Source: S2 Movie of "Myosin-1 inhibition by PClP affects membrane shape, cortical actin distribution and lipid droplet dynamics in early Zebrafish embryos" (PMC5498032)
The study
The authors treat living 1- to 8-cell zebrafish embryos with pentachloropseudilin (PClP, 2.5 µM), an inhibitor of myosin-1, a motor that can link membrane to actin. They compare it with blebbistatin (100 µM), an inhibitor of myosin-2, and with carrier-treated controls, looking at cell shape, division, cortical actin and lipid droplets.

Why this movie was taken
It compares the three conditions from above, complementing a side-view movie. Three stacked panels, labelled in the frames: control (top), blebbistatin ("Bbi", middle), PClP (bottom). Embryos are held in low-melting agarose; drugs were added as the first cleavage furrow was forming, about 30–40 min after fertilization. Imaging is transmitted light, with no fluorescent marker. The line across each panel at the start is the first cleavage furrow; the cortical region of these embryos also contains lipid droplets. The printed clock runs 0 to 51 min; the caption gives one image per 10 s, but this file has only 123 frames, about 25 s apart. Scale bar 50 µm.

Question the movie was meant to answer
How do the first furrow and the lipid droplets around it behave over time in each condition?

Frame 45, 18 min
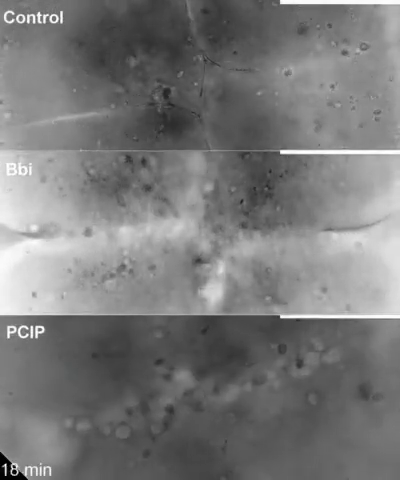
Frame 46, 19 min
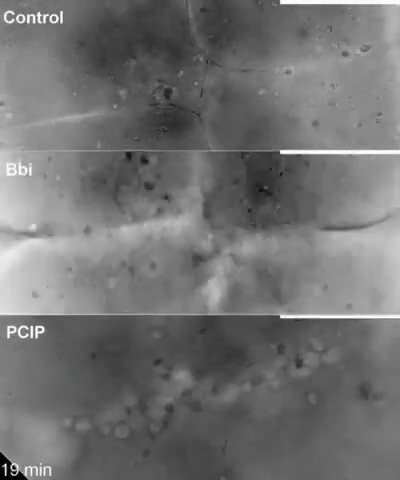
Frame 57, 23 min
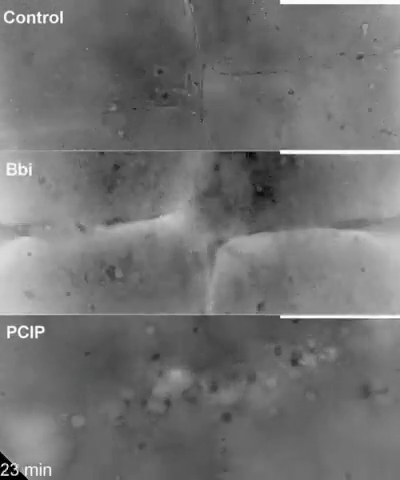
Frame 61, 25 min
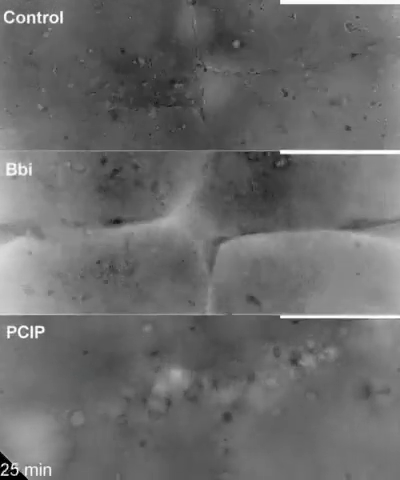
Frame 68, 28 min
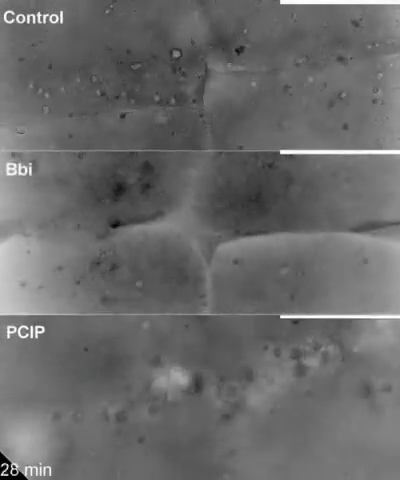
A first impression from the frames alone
PClP droplets accumulate first, then stop moving and miss two mobile spells of the control. Under PClP, droplets and pale bodies build up along the furrow between about 7 and 16 min. After that the same bodies stay almost in place to 51 min (notes: over 90% typically found in place after 50 s). Control droplets meanwhile go through mobile spells at 19-26 and 42-50 min. Published zebrafish work links droplet motility to the cleavage cycle (PMC4650301). Companion side views reportedly still show third furrows under PClP, so droplet motion may be uncoupled from a cell cycle that continues. Later increases in number are then hard to explain by lateral transport, which leaves surfacing, growth or focus. The cause could be loss of myosin-1, a trapping cortex, or an off-target or energy effect of the drug.

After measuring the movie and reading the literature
Myosin-1 drug stops the droplets' stop-and-go motion
In one filmed zebrafish embryo given a myosin-1 inhibitor, and in a second film, lipid droplets gather along the first division line and then move little, missing the bursts of motion seen in untreated embryos; the authors already report and plot this in a supplement.

What cannot be tested comes first: no movie here has a cell-cycle marker, an energy reporter, myosin-1 depletion or washout. The cause, and any uncoupling from the cell cycle, are therefore inference.

What is seen: in the single control embryo, cortical droplets move in bouts. In the single PClP embryo the bouts are missing. At 19-26 min, 183 of 800 control spot matches but 643 of 800 PClP matches are still in place after 50 s; at 42-50 min, 175 and 818 of 950. This holds both along and away from the furrow. Droplets build up along the furrow first. Blur leaves the pattern, and degrading contrast and compression weakens it but keeps it. S4 shows it too.

Several results limit this. During the control's own quiet period PClP is hardly stiller (0.70 against 0.62). PClP contrast rises through the movie, so its low early score may be partly poor signal and the stop time is uncertain. A focus change and splice contribute to the control's first dip. My measure gave no support in S5 and S6, and ran the opposite way in S5, though overlaid tracks make it unreliable there. The reader's "over 90%" is reached in only 16 of 83 frame pairs, and over 10 min most spots have shifted or been replaced. Phased motion is lost; the droplets are not fixed.

The authors already report this. S1 Text says phased movement could not be detected under PClP and that droplets gradually stop. S7 Fig plots droplet speed falling to near zero while control speed recovers, S6 Fig shows approach to the furrow, Fig 2B shows the accumulation in top view, and the main text states loss of active and inactive phases. The normal states come from PMC4650301. Only the longer top-view count is new.

My preferred cause is disturbed cortical actin, since the cortex thins from about 13 to 3 µm in five embryos under PClP but not blebbistatin, with lipid-rich clumps at the furrow. An off-target or energy effect remains open; support for it comes from related compounds only. Cycle uncoupling is partly plausible: third furrows form in one PClP embryo in S1 at about 36-54 min, but PClP embryos are arrested with 8 nuclei by 2 hpf, and droplets and furrows were not followed in one marked embryo. The finding is real in its core and already published.

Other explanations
1. Off-target or energy failure, about 25%. Not tested. For: single inhibitor; nuclear and cytoplasmic division both arrest; addition at 10-15 min freezes embryos at one cell; related pyrrolomycins have been proposed as protonophores (search summary only, not PClP). Against: third furrows still form in S1 when S2 droplets are already still (not shown to be the same embryo).

2. Cycle arrest in a quiet phase, about 15%. For: 8 nuclei at 2 hpf; PClP scores resemble the control's own quiet period (0.70 vs 0.62). Against: third furrows form under PClP. No same-embryo marker.

3. Imaging effect, about 5%. For: soft panel, rising contrast, splices. Against: mobile-window difference survives blur and degradation, is present near and far from the furrow, and S4 agrees.

4. Later increases in number come from surfacing, growth or focus. Possible in part; not separable in transmitted light. "Hard to explain by lateral transport" is weakened: the authors' tracks still approach the furrow up to about 27 min, and slow drift persists in S2.

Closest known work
PMC5498032 (opened, source): the same finding, tracked for about 30 min in side view. Left as new: only a 51-min top-view quantification of one embryo, with slow drift remaining after phased motion is lost.

PMC4650301 (opened, passages): nearest other paper, same senior author; active and inactive droplet states weakly coupled to cleavage, dependent on actomyosin. No mention of PClP in what I read.

PMC5541346 (opened, passages): lipase inhibition damps active-state shape fluctuation; droplets support embryonic ATP. Relevant to the energy rival.

PMC12942903 (search summary only): pyrrolomycins proposed as protonophores; not PClP, not embryos.

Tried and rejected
- Image correlation alone: confounded by splices and focus, so spot linking was added.
- S5 and S6 correlation: no support; S5 went the opposite way (PClP lower). Not trusted because of overlaid tracks and uneven contrast.
- Claim that PClP moves early then stops at a fixed minute: weakened, since early low scores coincide with low contrast.
- Residual cycle under PClP: small dips at frames 61-70 (0.68) and 91-95 (0.74) do not match control spells; not claimed.
- Over 90% in place: rejected, 16 of 83 frame pairs.
- One displacement value (28 px, frame 18) treated as a false match.
- First kymograph script failed, rerun in a check.

